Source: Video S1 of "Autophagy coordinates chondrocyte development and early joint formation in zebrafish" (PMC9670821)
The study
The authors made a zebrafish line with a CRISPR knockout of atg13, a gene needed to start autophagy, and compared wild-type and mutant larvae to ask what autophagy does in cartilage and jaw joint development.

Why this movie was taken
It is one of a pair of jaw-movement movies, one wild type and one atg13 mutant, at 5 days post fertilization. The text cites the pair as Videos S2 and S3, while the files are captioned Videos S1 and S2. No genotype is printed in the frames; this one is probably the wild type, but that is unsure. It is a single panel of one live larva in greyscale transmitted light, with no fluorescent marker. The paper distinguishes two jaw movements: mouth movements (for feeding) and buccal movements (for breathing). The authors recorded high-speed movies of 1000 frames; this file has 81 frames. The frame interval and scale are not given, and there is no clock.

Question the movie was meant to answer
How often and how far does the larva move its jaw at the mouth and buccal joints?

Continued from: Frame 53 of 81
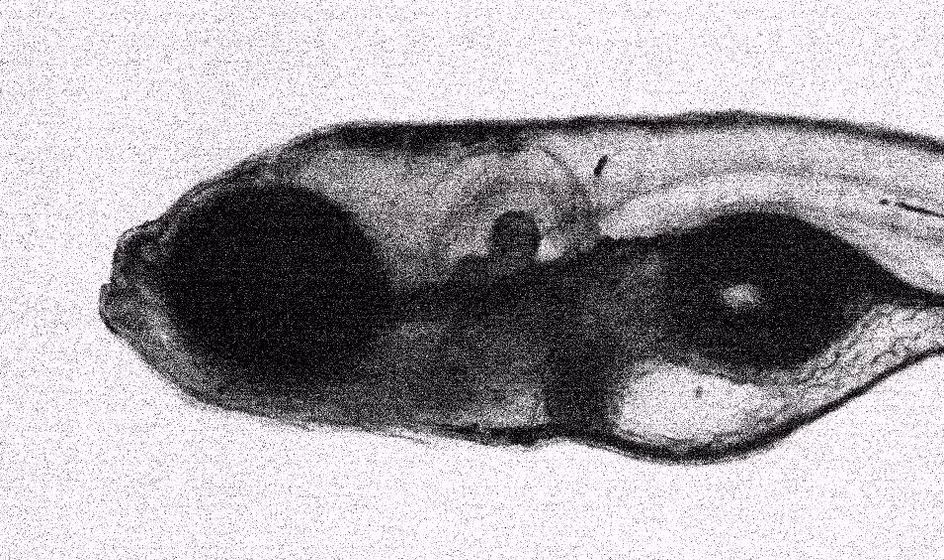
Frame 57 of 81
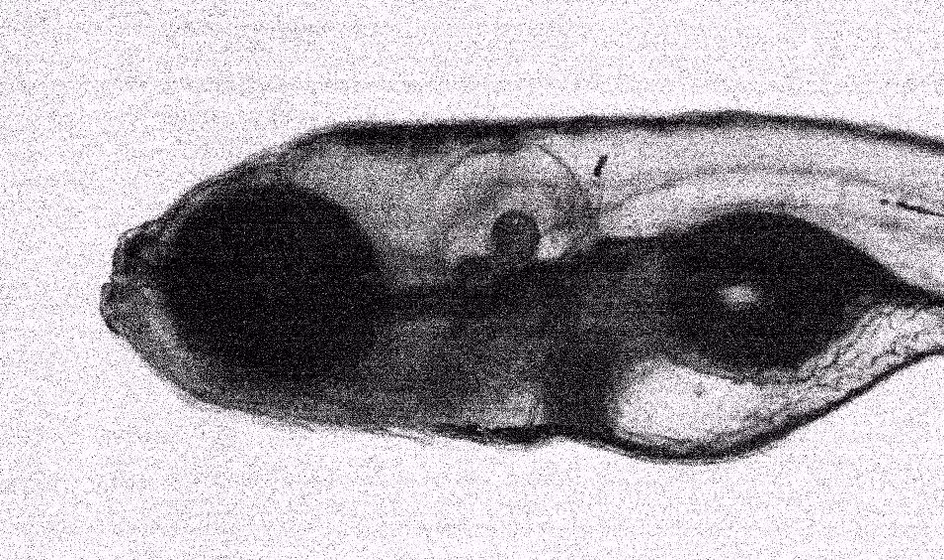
The larva keeps its mouth closed, so the pause after the fifth and sixth strokes now spans about twenty frames, roughly twice the pauses before the third and fifth. Meckel's cartilage still holds the lower lip against the upper lip in every frame from 53 to 57. The throat floor keeps its shallow outline under the eye, with no buccal stroke and no clear head lift. The jaw is therefore resting rather than making small breaths at the buccal joint alone, probably because the brainstem circuit is silent between bursts.

The tissue around the heart, just behind the throat, does keep changing: its pale patch spreads in frames 55 and 56, then is compact and bright by 57. Over the whole pause this change recurs about once every four frames, and the eye shows no such rhythm, so it is probably the heartbeat, with circulation continuing while ventilation rests. Healthy larvae of this age beat at about 188 per minute [PMC11413934]; if each beat really takes four frames, a frame would last roughly 0.08 seconds, but sparse sampling could disguise a faster beat.

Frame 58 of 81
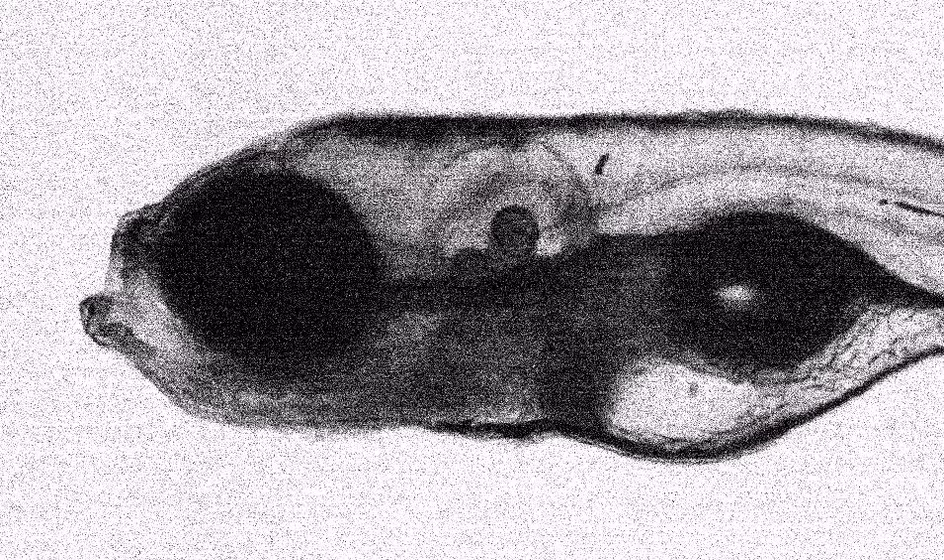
The larva ends its longest pause with a seventh mouth opening, and this is a full stroke in which jaw, buccal floor and skull move together within one frame interval. Meckel's cartilage swings down on its hinge, carrying the lower lip well below and in front of the upper lip, the widest gape so far, while a thin pale sheet between them is probably skin stretched at the mouth corner. The throat under the eye deepens and passes more light, so the buccal cavity is already widening, probably as the sternohyoideus pulls the hyoid down and back.

The eye rises strongly and the ear less, against a nearly still swim bladder, as expected if epaxial muscles rotate the skull on the trunk. The fold below the throat flattens, fitting a gill cover valve sealing during intake.

About twenty frames of rest have not reduced the reach of either joint. The pale patch near the heart dims too, but the throat now moves, so this cannot be read as heartbeat.

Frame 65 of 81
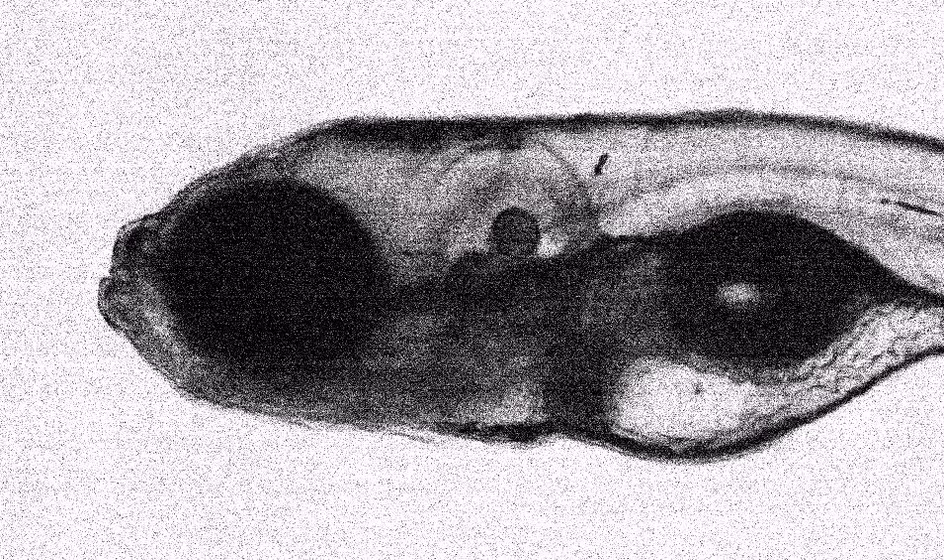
The larva closes its seventh stroke and opens an eighth time only two frames after the seventh gape, so a fourth close pair appears and bursts of strokes look more convincing. By frame 59 Meckel's cartilage has swung the lower lip against the upper lip, probably under the adductor mandibulae, while the throat under the still-raised eye stays deep: the mouth again shuts before the floor recovers.

In frame 60 the lips part widely, but the floor is drawn up above its resting level, its edge is blurred, and the eye has sunk a little. This matches the drawn-up throat at the start of the third and fifth strokes, so the hyoid is probably being pulled forward as the jaw drops. By frame 61 the mouth is nearly shut, the throat has filled out again and the ear has risen slightly, so a modest buccal expansion and head lift follow the gape here too. The lips then stay together to frame 65 as the eye sinks and the floor settles.

The pale patch by the heart is bright again by frame 65 in the closed jaw, consistent with the heartbeat seen during the earlier rest.

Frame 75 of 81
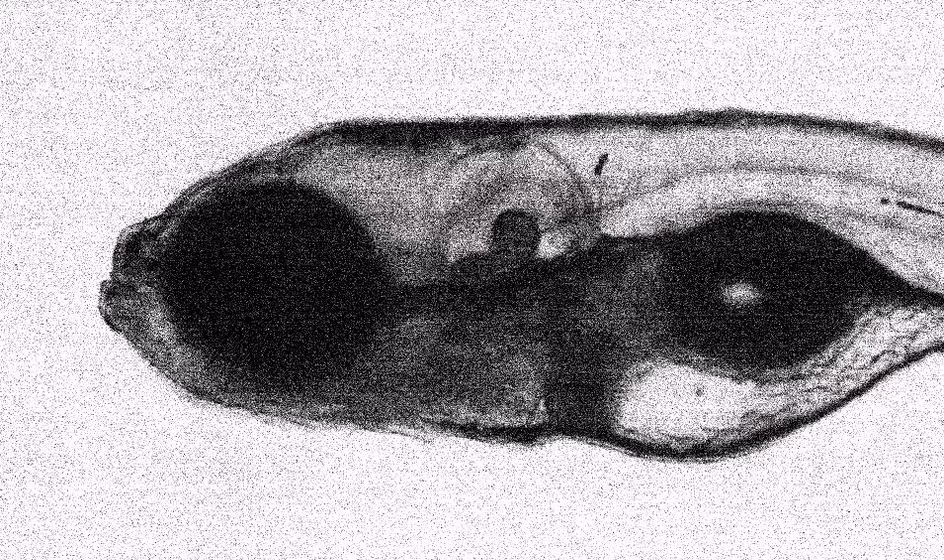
The larva rests again after its fourth close pair of strokes, so the pattern of short bursts and longer pauses continues. Meckel's cartilage keeps the lower lip against the upper lip in every frame from 65 to 75, and the throat floor holds its shallow outline with no buccal stroke. No renewed head lift suggests a stroke hidden between frames. The eye and lips sink slightly, by one or two hundredths of an eye diameter, probably the last passive recoil of the neck tissues; they end a little above their starting height because the whole body, swim bladder included, has also shifted up slightly since the seventh stroke.

Just behind the throat, the pale patch beside the heart keeps its rhythm: it is thin in frames 67, 71 and 75 and broader or brighter in between, about one cycle in four frames, as in the previous long rest. A steady cycle beside a still jaw strengthens the idea that the heart keeps beating while ventilation rests, its blood-filled chambers probably blocking light as they fill or shift. A true rate would need the frame interval.

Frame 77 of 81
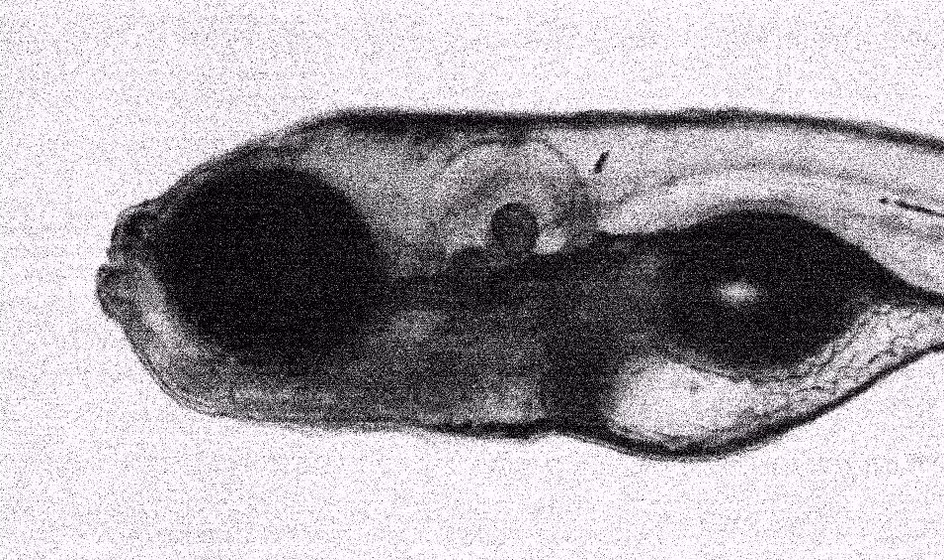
The larva begins its ninth stroke after a pause of about fourteen frames, and the mouth and buccal floor move in sequence. In frame 76 Meckel's cartilage has swung the lower lip down and forward into a wide gape, while the throat under the eye is still shallow, drawn up behind the eye, and the eye has made less than half of its rise. The protractor hyoideus probably dominates this early phase.

By frame 77 the lips have nearly met again, yet the throat has become deep and squared, with paler, probably stretched tissue. The sternohyoideus therefore probably pulls the hyoid down while the adductor mandibulae is already closing the jaw, which would trap water taken in for the gills.

The eye and upper lip rise most between these two frames, against a nearly still swim bladder, so head lift here follows buccal expansion more closely than gape, probably through epaxial contraction. The fold below the throat has already flattened in frame 76 and stays flat in 77, which fits a gill cover valve that seals as the mouth opens, before the cavity expands. The delay suggests the two joints are driven with separate timing.

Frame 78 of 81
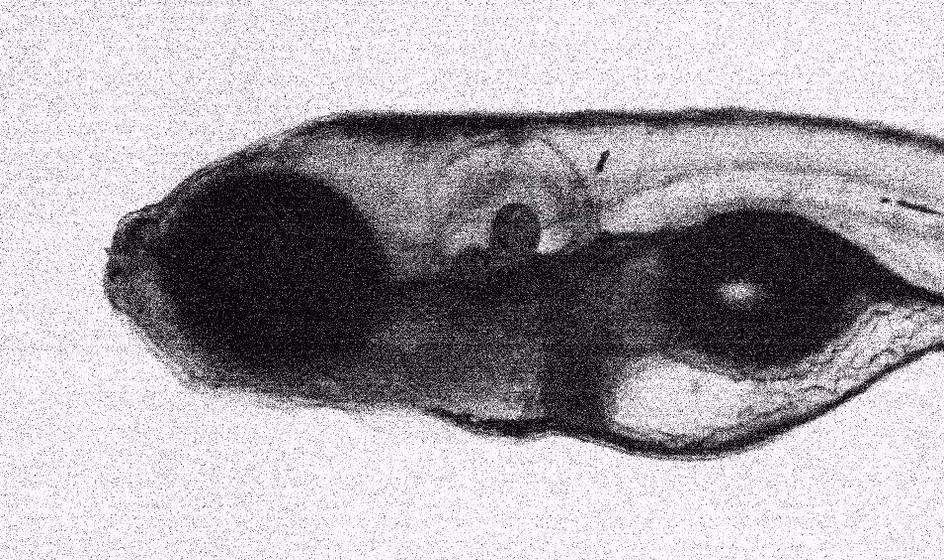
The larva compresses its buccal cavity behind a closed mouth, completing the ninth stroke in order: jaw opening, floor expansion as the jaw shuts, then floor compression. Meckel's cartilage brings the lower lip up and back fully against the upper lip. The deep, squared throat rises well above its resting level to a slope ending in a ventral corner under the eye, and its tissue darkens, as expected if the stretched wall folds back together. The floor's blurred edge suggests it was still rising during the exposure.

The sternohyoideus has probably relaxed, letting the hyoid recoil, perhaps helped by the intermandibular and interhyoid muscles. With the lips sealed, as after the first and fifth strokes, displaced water should leave mainly past the gills. A small flap reappears below the throat ahead of the heart, possibly the gill cover membrane lifting, as it did in frame 6, though outflow itself is not visible.

The eye sinks only slightly and the ear not at all, so head lift again relaxes more slowly than the floor. This sequence suits a breathing pump, but suction feeding can follow the same order.

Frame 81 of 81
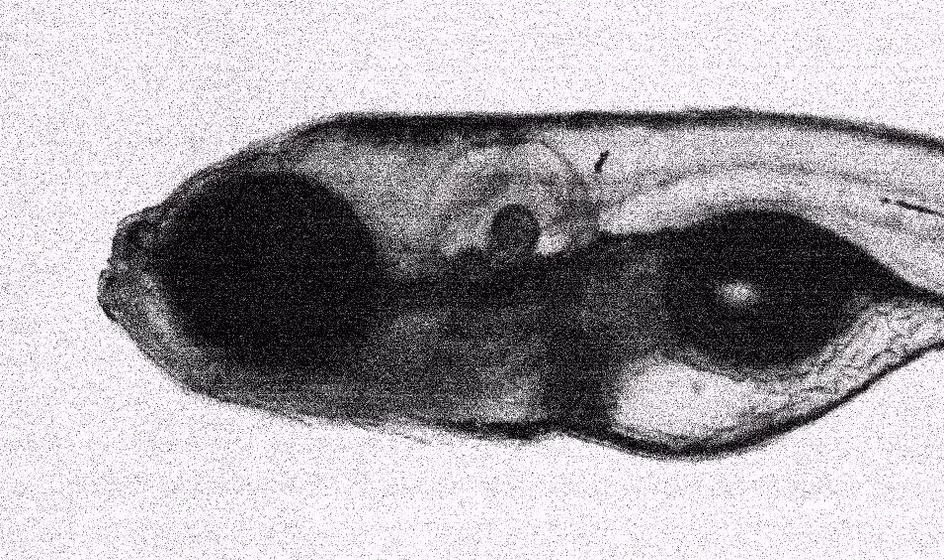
The larva opens its mouth a tenth time, three frames after the ninth gape, and closes it again, completing a fifth pair of strokes. In frame 79 Meckel's cartilage has swung the lower lip down and forward, and the eye rises to its highest point of the movie against a nearly still swim bladder. The sharp corner of the throat smooths into a rounded, somewhat paler floor without the deep, squared bulge of frame 77, so protractor hyoideus action probably outweighs hyoid depression here, unless a deeper phase fell between frames.

By frame 80 the lips have met, probably under the adductor mandibulae, while the throat stays full and the eye keeps sinking through frame 81. The thin fold below the throat reappears, fitting a gill cover membrane released after intake.

Across the movie, ten openings form five close pairs, the second opening of the third pair being caught only in part, and both joints move repeatedly. This fits intermittent ventilation better than isolated strikes, but without a frame interval or a confirmed genotype, and with one larva, it cannot show what Atg13 contributes.

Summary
This 5-day larva drives a largely cartilaginous jaw in short strokes separated by rests. Meckel's cartilage rotates at its hinge to open the mouth, the hyoid skeleton probably lowers the buccal floor, and the skull tilts up on the trunk. By known anatomy, the protractor hyoideus and sternohyoideus probably drive opening and expansion, and the adductor mandibulae closing. The mouth opens about ten times: frames 4, 7, 20, 21–22, 34–35, 37, 58, 60, 76 and 79. They form five close pairs; the opening at 21–22 is caught only in part, but a new floor drop and head lift support it. Rests last eleven to twenty frames, the longest from 38 to 57. Expansion is deepest in frames 20, 35, 58 and 77, clear in 37 and more modest elsewhere. In the clearest cycle the mouth gapes with the throat drawn up (76), the floor drops as it closes (77), then the floor rises above rest behind sealed lips (78). This order suits pumping water over the gills, although no flow is visible. By frame 81 the lips are together but the skull is still raised. The heart region keeps a rhythm of about four frames while the jaw rests.

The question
The movie answers it partly. The mouth opens about ten times in 81 frames. Buccal depression is strong in about five strokes (20, 35, 37, 58, 77) and weak or late in the others. The widest gape is at 58, where the lower lip tip moves forward by about a tenth of an eye diameter and down, relative to the lifted skull, by about an eighth. The deepest floor is at 20, lowered by roughly a tenth of an eye diameter from frame 1. Frame 1 gives the resting reference; frame 36 is closed but compressed. Rates per second and true distances cannot be given without frame interval or scale. If the four-frame rhythm is a heartbeat near the usual 188 per minute [PMC11413934], the clip lasts roughly six to seven seconds, but that is a guess. In the partner movie the other larva opens its mouth about sixteen times, with smaller lip movements (at most about a twentieth of its eye diameter), almost no buccal depression or head lift, and no clearly inflated swim bladder. One larva of each kind, with unprinted genotypes, cannot establish Atg13's role.

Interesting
First, strokes come in pairs, with two gapes one to three frames apart and then long rests. A brainstem circuit may fire in bursts, or the animal may be responding to handling. Clustered gaping with quiet intervals is known in larvae of this age, though spread-out gaping is commoner [PMC8265374]. I am fairly sure of the pattern, less of the cause. Longer full-rate recordings at different oxygen levels, with hindbrain calcium imaging, would test it.

Second, the skull lifts with most strokes and settles more slowly than the jaw, taking about ten frames after frame 38. It stays down in frame 34, when only the lower jaw has opened, and rises once the buccal floor drops. Slow epaxial relaxation or passive neck recoil could explain the delay. I am fairly sure of the movement, but mounting may influence it, and the whole body also shifts up slightly late in the movie. Epaxial calcium imaging or local muscle ablation could separate the causes.

Third, the mouth and a drawn-up throat often lead the floor drop (19–20, 34–35, 60–61, 76–77), while in 58 all are seen together, perhaps because the early phase fell between frames. The fold below the throat flattens in the early phase and lifts during compression (6, 78), as a gill cover valve would. Separate motor timing, or joint and tissue stiffness, could produce the delay. I am moderately sure, given the sampling. Tracking jaw and hyoid with labelled cartilage at full frame rate, alongside muscle calcium imaging, would test it.

